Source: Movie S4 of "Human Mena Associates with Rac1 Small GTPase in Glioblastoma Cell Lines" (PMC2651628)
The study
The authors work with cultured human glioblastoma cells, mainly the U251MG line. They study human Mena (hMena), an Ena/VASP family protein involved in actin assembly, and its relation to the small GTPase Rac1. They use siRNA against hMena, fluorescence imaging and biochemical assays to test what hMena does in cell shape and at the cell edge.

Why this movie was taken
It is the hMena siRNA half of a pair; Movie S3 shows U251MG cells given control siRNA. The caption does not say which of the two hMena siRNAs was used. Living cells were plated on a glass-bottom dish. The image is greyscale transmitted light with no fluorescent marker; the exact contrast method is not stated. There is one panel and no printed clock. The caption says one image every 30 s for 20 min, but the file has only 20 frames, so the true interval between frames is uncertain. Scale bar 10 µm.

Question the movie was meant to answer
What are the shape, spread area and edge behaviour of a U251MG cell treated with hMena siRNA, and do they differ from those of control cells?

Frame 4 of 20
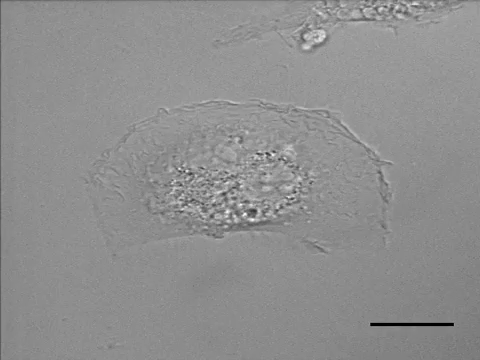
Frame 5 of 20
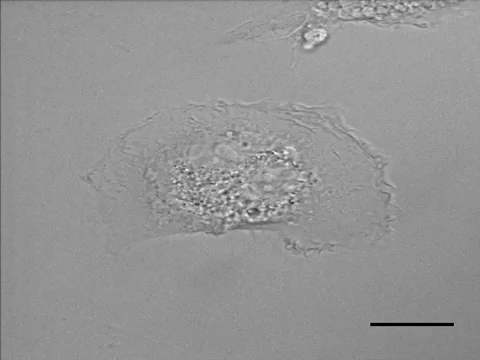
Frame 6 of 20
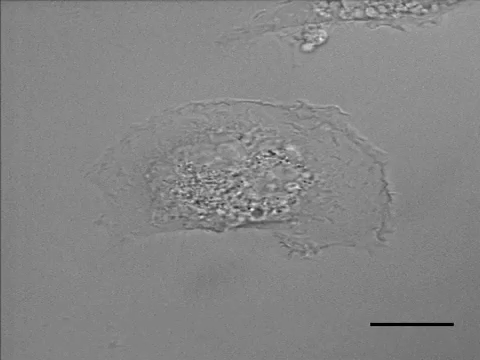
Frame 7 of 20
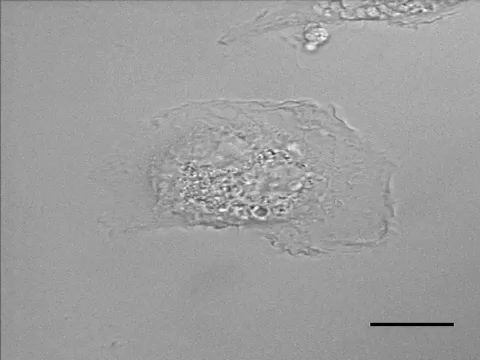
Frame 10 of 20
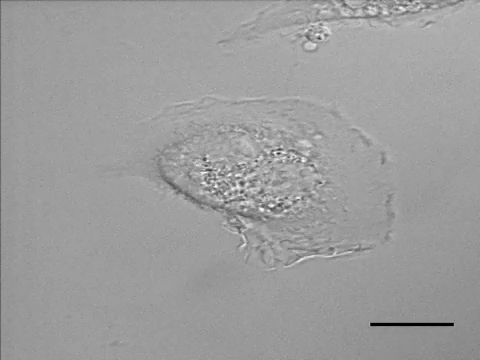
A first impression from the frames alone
The strongest ruffling appears to travel one way around the cell like a slow lateral wave. The frames show the most pronounced folding on the crest, shoulder and flank (3-6), then at the lower corner (7-9), along the trailing side (10-13), on its tail half (15-17), on the tail (18-19), and finally around the tip on its convex side (20). The notes treat these as separate local bursts, but together they fit one active zone passing around much of the perimeter in one direction. From lower corner to tail it covers very roughly 30 µm in about 11 frames, or about 3 µm per interval. Lateral and circulating actin waves are known in other cell types; calling this one is inference. Against it, the lower corner stays partly active through frame 18, the concave-side ruffle starts while the convex ridge is still active, and with one cell and one pass, chance spread or geometry is possible.

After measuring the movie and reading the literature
Edge ruffling spreads along one trailing side
In 1 of 1 hMena siRNA-treated cell that could be followed, folding of the cell edge spread once along the trailing side to the tail, but the measurements do not show a single wave travelling around the whole cell.

The claim of one ruffling wave passing round the cell is not supported by whole-perimeter tests. The contrast centre shows no trend with time, the order along the trailing side is not significant under circular shifts, and an automatic map taken over all sectors has the opposite sign because the old left lamella dominates it. These tests are weakened by the bright body edge. No second knockdown movie exists.

What survives is narrower: in 1 of 1 followed cell, folding spreads once along the trailing side. A patch is clear there at frame 3, with weak signal earlier, and a quiet gap separates it from the flank; they join at frames 6-8. Its leading limit reaches the tail tip at frame 18 at about 1.5 µm per interval, half the first estimate. That reading was by eye and not blind. An automatic map gives the same order in four sectors up to frame 10, at some thresholds only, then fails. Folds later lie on both sides of the tail.

The earlier legs differ from the first description. Crest, shoulder and upper flank rise together, and most convex bins fall together at frames 10-13. The start of the trailing side stays folded to frame 18, so the zone widens; its quieting in frames 19-20, while the tail is active, is the part most like a moving zone.

Focus cannot be set aside. The neighbour and crest soften through the movie, and the cell body loses fine texture at frame 11, just when the convex edge fades. The lower flank gains contrast in the following frames, so focus is not the whole story. Geometry is the strongest rival: the left lamella shrinks in step with the new fringe, although folds are present before the collapse.

The best reading is a widening, sideways spread of ruffling during a change of shape. That is seen; actin, Rac, local excitation and hMena as causes are untested. In control Movie S3, 0 of 4 cells show it by eye, and 0 of 1 in Movie S1, but those cells are not matched for size, contact or treatment.

The source text and figures viewed report how much lamellipodium there is, not its travel; part of the Discussion was not read. Lateral travel round the perimeter is already known in other cells (PMC3914813; PMC3086868; PMC6705860). This is one possible new example. Matched perimeter maps of many cells would decide it.

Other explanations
1. Retraction and body-tilt geometry, about 20%. FOR: shrinking left lamella and growing fringe form parallel diagonals in frames 4-10; no force or actin marker. AGAINST: folds lie outside the smooth edge by frame 3, before the collapse; the tail edge re-advances in frames 18-20. 
2. One zone circling the perimeter (the first reader's reading), about 12%. FOR: clockwise order on the trailing side and tail; rear of the zone quiets in frames 19-20. AGAINST: crest and flank rise together, trailing patch starts apart, convex bins fall together, phase shows no trend. 
3. Local bursts in chance order, about 10%. FOR: circular-shift p=0.24 and 0.19. AGAINST: near-monotonic hand-read front, though not read blind. 
4. Focus drift as the whole cause, about 3%; it probably contributes to convex fading. FOR: neighbour, crest and, at frame 11, body texture soften. AGAINST: lower flank gains contrast, and drift alone would not produce an ordered front.

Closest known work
Nearest opened: PMC3914813 (passages). It states that protrusions travelling along the perimeter and lateral waves round the circumference are known in many spreading cells, and proposes that filament density can 'infect' neighbouring edge. Same: sideways spread along the edge. Differs: a model, not hMena knockdown glioblastoma. 
PMC6705860 (passages): peripheral ruffles biased before turns in microglia, likened to lateral membrane waves. Differs: about 6 s period. 
PMC3086868 (passages): travelling protrusion waves in keratocytes on high adhesion, 100-400 s. Differs: repeated waves, here one pass. 
PMC7380942 (passages): Rac/Rho waves from front to rear in breast cancer cells; measured by probe, not edge folding. 
PMC7239657 (passages): Ena/VASP loss changes lamellipodia; passages shown do not report lateral ruffle spread. 
Seen as abstract only: PMC5902610. Dobereiner 2006 known only through citations. 
Left as new: one example in an hMena siRNA-treated U251MG cell, invading the trailing side; no new mechanism.

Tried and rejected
Drift estimate from the neighbour: unreliable, neighbour moves and one frame gave a false jump. Automatic outline: breaks on the faint convex edge, worst from frame 11; hand outlines used instead. Centroid phase: no trend. Circular-shift order: not significant. Fringe map: useful only to frame 10, threshold-dependent, opposite sign over all sectors. Control patch contrast: some corners fade (14.8 to 10.2; 10.5 to 6.4); not a matched perimeter map, so the control absence is by eye. Movie S1 edge radius: parts of the arc advance and the right side withdraws; no travelling band identified, but drift and ruffle texture were not separated. The neighbour in the main movie shows local folds at its lower right edge in frames 15-19, but is cut by the frame and was not mapped.

